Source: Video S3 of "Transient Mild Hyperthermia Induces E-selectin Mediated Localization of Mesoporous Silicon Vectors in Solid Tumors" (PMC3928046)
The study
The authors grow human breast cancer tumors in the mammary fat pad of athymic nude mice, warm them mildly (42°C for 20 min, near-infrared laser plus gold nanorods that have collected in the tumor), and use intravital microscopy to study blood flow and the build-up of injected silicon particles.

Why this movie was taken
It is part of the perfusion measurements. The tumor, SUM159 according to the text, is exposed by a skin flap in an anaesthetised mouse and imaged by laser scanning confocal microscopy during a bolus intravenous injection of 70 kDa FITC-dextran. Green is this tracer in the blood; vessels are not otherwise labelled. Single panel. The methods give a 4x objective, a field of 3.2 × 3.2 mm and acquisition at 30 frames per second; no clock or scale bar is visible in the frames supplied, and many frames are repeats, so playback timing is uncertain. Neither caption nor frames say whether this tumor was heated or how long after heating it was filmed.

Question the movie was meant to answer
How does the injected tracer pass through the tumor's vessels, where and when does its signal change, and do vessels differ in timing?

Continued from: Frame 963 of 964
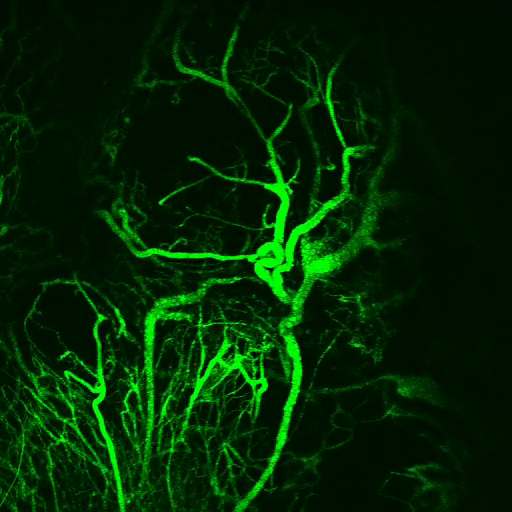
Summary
Feeding arterioles carry FITC-dextran-labelled plasma into a branching tumor network, fine vessels distribute it, and wide vessels, probably veins, collect it. Times are frame numbers. One sampled frame in five is a regular repeat, as after frame-rate conversion, so the order and relative timing are not distorted. The tissue also jogs every 21 frames or so; at 30 frames per second that is about 86 per minute, close to breathing in isoflurane-anaesthetised mice (84 ± 6 after 30 minutes, PMC4858227). Playback is therefore probably near real time, about 32 s in all.

Tracer first shows at about frame 55, and a dilute front then lights the feeders until about 103. Concentrated plasma brightens a looped vessel from about 97, then enters the right trunk and left straight vessel from about 105. During frames 113–137 it passes the trunk's coil and knot into three branches, the middle one last. The trunk peaks at about 155–165 and then declines. During 155–213 fine vessels fill into meshes while the looped vessel fades. From about 213–297 a broad curved vessel and a straight channel between the feeders fill, and slow vessels strengthen to about 411–525.

From about frame 615 most signal is nearly steady, probably because tracer has mixed into recirculating plasma, while a thin arc is still filling. A single jump of about 40 µm at 617–623 reverses at once, and no spreading leakage is detected.

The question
The movie answers this clearly for the order of filling, but only partly for flow itself. Tracer enters by feeders (frames 55–125), spreads through branches (125–183) and fine meshes (155–213), then fills wide, vein-like channels (213–525) before a plateau. Vessels clearly differ in timing: the looped vessel is half-filled about 7 frames before the straight vessel and fades early, the middle branch lags its siblings at 125–155, and the cross vessel's end patch fills late. The label front takes about 20 frames to climb 1.2 mm of the straight vessel, but about 360 frames to advance 0.54 mm along the thin arc. At real-time playback that is roughly 1.8 mm/s against 0.045 mm/s, a 40-fold difference.

The trunk's saturated core hides its true peak height, but its edges show the peak's timing. Vein identity rests on late filling and shape, and front speeds are not red-cell velocities. Dark areas may be unperfused, sparsely vascularised or out of focus. Without heating status or a comparison tumor, no warming effect can be inferred.

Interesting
1. The looped vessel and its granular neighbour fill before the concentrated pulse in either visible feeder, peak at about frames 125–131, then fade before the meshes finish filling. They are therefore unlikely to drain tissue fed by those feeders. A separate arterial supply, or drainage from nearby host tissue reached earlier, would fit. The early pulse is clear; its cause is uncertain. Labelled red-cell tracking, with depth stacks, would show flow direction and connections.

2. The middle branch lags although its base (about 36 µm wide) is wider than the left branch (about 27 µm) and only slightly narrower than the right (about 42 µm), so its calibre there is unlikely to explain the delay. Downstream resistance or uneven splitting at the knot could slow it. I am confident of the lag, less of the cause. Unsaturated imaging and line-scan velocimetry in all three branches would test this.

3. The thin arc above the left straight vessel fills in one direction over frames 260–700, while fast flow continues in the artery it crosses. It may join points of nearly equal pressure, leaving little force to drive flow. That is a guess; red-cell tracking in the arc and depth stacks of its two ends would test it.

4. Fine vessels low in the field run densely and roughly parallel, while a rounded area between the upper branches stays sparse (frames 297–963). The former may be host muscle or skin capillaries and the latter a poorly vascularised tumor nodule. This is a guess; fluorescent SUM159 cells, depth stacks and CD31 staining would distinguish them.

